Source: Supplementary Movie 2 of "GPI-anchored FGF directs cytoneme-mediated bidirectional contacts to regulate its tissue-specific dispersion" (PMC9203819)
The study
In Drosophila larvae, a group of wing imaginal disc cells makes the FGF Branchless (Bnl). The nearby air-sac primordium (ASP), a tubular tracheal epithelium, carries the FGF receptor Breathless (Btl) and was already known to take up Bnl through thin signalling filopodia called cytonemes. The authors ask how signal-making and signal-receiving cells find each other and how the signal is passed on.

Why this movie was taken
It is part of the basic description of the ASP and Bnl source in otherwise unmanipulated tissue. A wing disc was cultured ex vivo and filmed live. ASP membranes are green (btl-Gal4 driving CD8:GFP); Bnl-source cell membranes are red (bnl-LexA driving mCherryCAAX). Both markers show cell membrane; Bnl itself is not labelled. Left panel: green and red merged; right panel: red alone, same field. Five frames; the printed clock runs from 0 to 20 min. Scale bar 10 µm.

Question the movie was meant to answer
How do the membranes and any thin protrusions of the two tissues behave over time, and how are they placed relative to each other?

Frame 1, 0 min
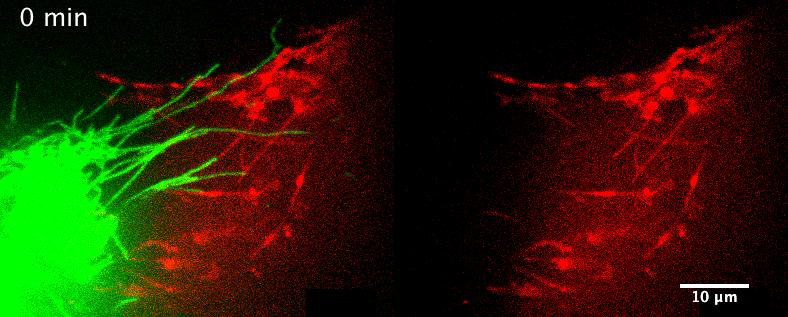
The air-sac primordium (ASP) is reaching toward its source of growth factor, and the source cells are reaching back, so that some protrusions of the two tissues already meet end to end. The ASP is a tracheal epithelial tube lying against the wing disc. Its cells carry the FGF receptor Btl, and earlier work shows that Bnl from the disc guides its growth and is taken up through cytonemes, thin and typically actin-based extensions. The experiment asks whether only the receiver searches or whether both tissues send out membrane to meet.

At the start, CD8:GFP outlines a dense ASP tip bearing many cytonemes. The longest extend roughly 25–30 µm over the Bnl-source territory, while those on the flank away from the source are fewer and mostly short, a bias that fits guidance by source-derived cues. Several arise separately, converge into bundles and splay again at their ends, so neighbouring cells probably share tracks.

mCherryCAAX shows that the source also forms thin processes. Two slanting ones, about 8 and 12 µm long, run down from the upper source, and each ends within about 0.5 µm of the tip of an ASP cytoneme in the lower bundle. A third, straight process in mid-field overlaps the end of another branch of that bundle for about 3 µm. Such paired ends would be expected if cytonemes from both sides find each other, although this resolution cannot prove contact, and with Bnl unlabelled no transfer can be inferred. Other source processes fan out close to the lower ASP flank, and a long beaded strand beside the upper ASP cytonemes could be a tissue edge.

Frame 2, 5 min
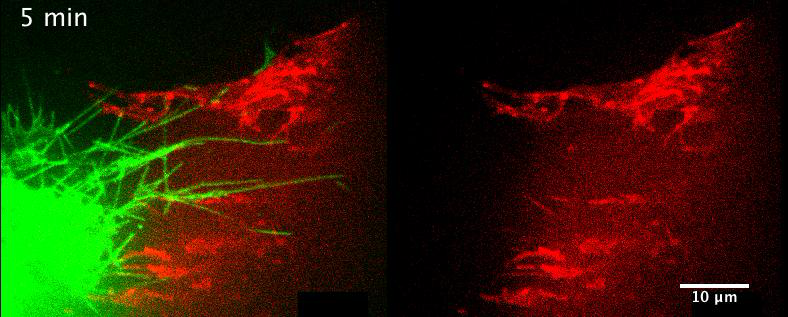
Both tissues rebuild their protrusions within five minutes, and the end-to-end pairs between them come apart. The two slanting source processes whose ends met ASP cytonemes are no longer visible, and the lower ASP bundle now runs far past those meeting points, ending about 14 µm farther out. The straight mid-field source process remains, but now lies alongside this bundle, so an end-to-end arrangement has been exchanged for a side-by-side one. This would fit meetings that form and dissolve quickly, though a process leaving focus would look the same.

If it is the same bundle, its net advance of nearly 3 µm/min is fast: cytonemes of muscle progenitors in the same disc average about 1 µm/min [PMC8897416]. A small ASP fragment already lay about 1.5 µm from the new end point at 0 min, so part of the gain may be a shaft coming into focus. The middle bundle still spans the source territory, but its tip has drawn back by roughly 2–3 µm. Near their bases, ASP cytonemes form a denser, crossing mesh, and more short processes appear on the flank away from the source, where the dense ASP membrane has receded by about 4–5 µm. Such a shift of the ASP in focus or tilt could reveal cytonemes that were there before.

Source processes beside the lower ASP flank remain, now as a thicker, comb-like group close to short ASP protrusions. Since the slanting processes were also close to a partner, proximity alone does not seem to preserve a protrusion. The long upper strand now joins a looped membrane border, favouring a tissue edge over a lone cytoneme.

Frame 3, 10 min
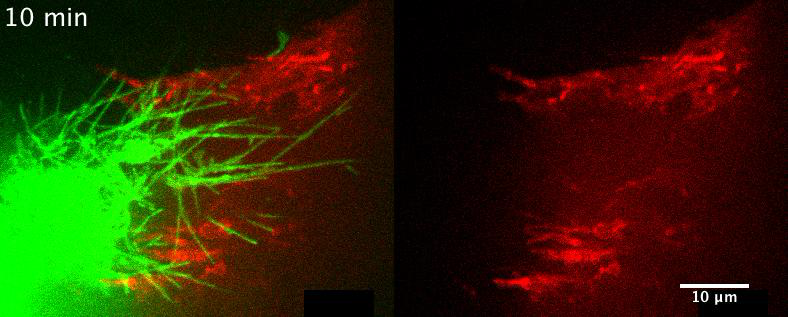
The ASP now spreads its reach sideways more than forward. The longest cytoneme bundle, which appeared to advance rapidly before, ends at nearly the same distance, so its growth has probably paused or balanced retraction. Meanwhile the thick middle bundle has given way to several thinner, splayed cytonemes. New oblique ones run from the long bundle's base across the source comb, and another long one slants toward the upper source, so the ASP samples a broader arc of source territory. At the middle bundle's root, ASP membrane broadens into a patch about 4–5 µm wide, perhaps a cell front advancing or a convergence of cytoneme bases.

On the lower flank, the source keeps its comb of processes, now more distinctly finger-like and pointing toward the ASP, while ASP cytonemes lengthen among them and the area where the two membranes overlap grows several-fold. This persistence supports a lasting two-sided interface, though overlap still cannot establish contact. Away from it, the straight mid-field source process that lay along the ASP bundle has almost gone, and a fainter, arched source process now curves through mid-field above the comb. The source is therefore still extending membrane here while losing it. A focal shift could contribute to the extra cytonemes and to this exchange.

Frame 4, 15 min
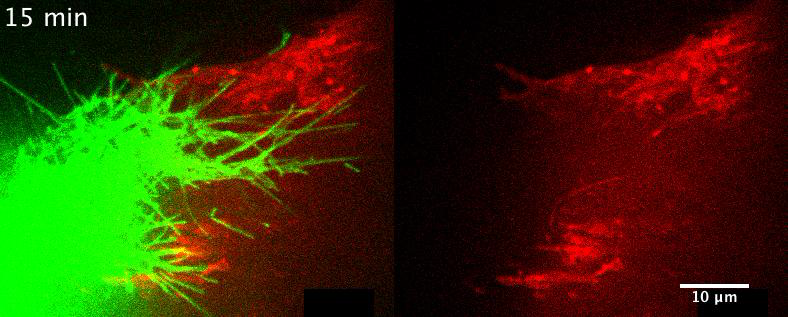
The ASP body now appears to advance along its own cytonemes. Its dense membrane has filled most of the basal mesh in the upper half, reaching about 3 µm beyond the earlier patch but 10 µm or more along the lower bundle, while the longest cytoneme tips barely moved. The free cytonemes therefore shorten mainly at their bases. The 10-minute patch has merged into this front, favouring an advancing cell front over converging bases, and the remaining gaps suggest that membrane spreads between cytonemes like webbing. However, the lower ASP front also moved out by 3–6 µm and the flank away from the source filled in too, so ASP tissue tilting or drifting into focus could produce much of this.

On the lower flank, the ASP's oblique cytonemes have thinned to a faint strand and one bright piece that keeps its 10-minute place over the source, with no visible shaft. The short ASP cytonemes still interdigitate with the source comb, with more signal overlap. The source also shows a thin, curved process arching from the comb. Another process, below its upper border, points toward the ASP and ends in a bright tip lying directly over a thick ASP cytoneme, a new place where protrusions of the two tissues come together, though at this resolution they could merely cross. One long ASP cytoneme points away from the source, showing that outreach is biased, not exclusive.

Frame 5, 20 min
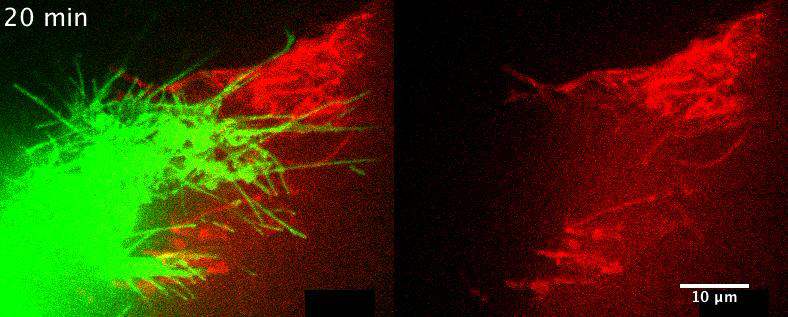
The ASP's source-facing lobe keeps spreading along its cytonemes. A perforated membrane sheet now fills gaps between bundles that were open at 15 min, nearly to where the lower bundle splayed, while the farthest tips gain only about 2 µm. This supports membrane webbing between cytonemes. On the flank away from the source, the dense membrane has thinned to reveal many separate cytonemes, so its earlier filling-in was probably tilt or focus, and tilt may also contribute to the advance.

The ASP extends new oblique cytonemes, some 12 µm long, from the sheet toward the lower source area, and a thick one now runs unbroken to the ASP piece at the upper source edge, where only a shorter stretch showed before. The source replaces its arched process with a straighter one about 13 µm long, possibly the same process straightened. Its base overlaps an ASP cytoneme from the lower flank and its far part overlaps a spot of ASP membrane. From the upper source, one curved process reaches down past the upper ASP cytonemes, and another bends onto the lower long cytoneme and follows it for about 5 µm before ending near the sheet. Source and ASP processes thus come together end to side and side by side at places where they did not at 15 min. Both tissues keep remaking their pairings in shared space, although contact and Bnl transfer remain unproven.

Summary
The Bnl-source cells of the disc make the FGF, and the ASP carries its receptor, Btl. Earlier work shows that Bnl guides ASP growth and is taken up through cytonemes. In this movie both tissues extend thin membrane processes into the space they share, and these come together and separate repeatedly. At 0 min three branches of one ASP bundle end at the ends of source processes, while other source processes fan out beside the lower ASP flank. By 5 min two of these source processes are gone and the ASP bundle ends about 14 µm farther out, if it is the same bundle, with the third source process alongside it. At 10 min that process has also nearly gone, a faint arched one appears, the ASP reaches over a wider arc and the lower source comb points toward it. From 15 to 20 min dense ASP membrane, then a perforated sheet, occupies space between cytonemes whose tips barely advance. The comb stays interdigitated with short ASP cytonemes, while new source processes end on or run along ASP cytonemes elsewhere. Tilt or focus drift probably contributes to the apparent ASP advance.

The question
The movie answers the question in good part. It clearly shows that both tissues bear thin protrusions, that these are biased toward each other but not exclusively, and that their arrangement changes within five minutes. The 0 min frame best shows protrusions paired end to end, and the 5 min frame shows that pairing lost. The 10 to 20 min frames show interdigitation on the lower flank, and 15 to 20 min show new pairings away from it. This pattern fits contacts that repeatedly form and dissolve. Five-minute gaps and focal shifts prevent reliable tracking of individual protrusions, so lifetimes and speeds remain uncertain. Total overlap between the two markers is no greater than chance crossing would give, so only the paired ends and shared paths suggest contact, and they do not establish it. With Bnl unlabelled the movie cannot show signal transfer or that the protrusions find each other through it.

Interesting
First, ASP membrane seems to fill the gaps between cytonemes (10 to 20 min), so cytonemes might serve as tracks for epithelial advance as well as for signalling. Confidence is low to moderate because of tilt. Fast volumetric imaging with an actin reporter, with Arp2/3 inhibited in the ASP, would test this.

Second, a small piece of ASP membrane sits at the upper source edge in all five frames and shifts with the source to within about 1 µm. A cytoneme visibly joins it at 0 and 20 min. Another fragment stays near where the lower bundle's tip halts from 5 min on. These could be anchored ends whose shafts leave focus, or detached remnants. Confidence is moderate that the pieces persist and low for the cause; volumetric tracking and photobleaching of the shaft would distinguish these.

Third, the source comb beside the ASP persists as a group, whereas two source processes that met ASP tips end to end at 0 min were gone five minutes later. Proximity to a partner therefore does not by itself preserve a protrusion, and brief end-to-end meetings may coexist with a longer-lived interdigitated zone. Confidence is moderate for the pattern and low for the cause, since focus could hide the lost processes. A synaptobrevin-type split-GFP contact reporter, with volumes taken every 30 s, would test it.

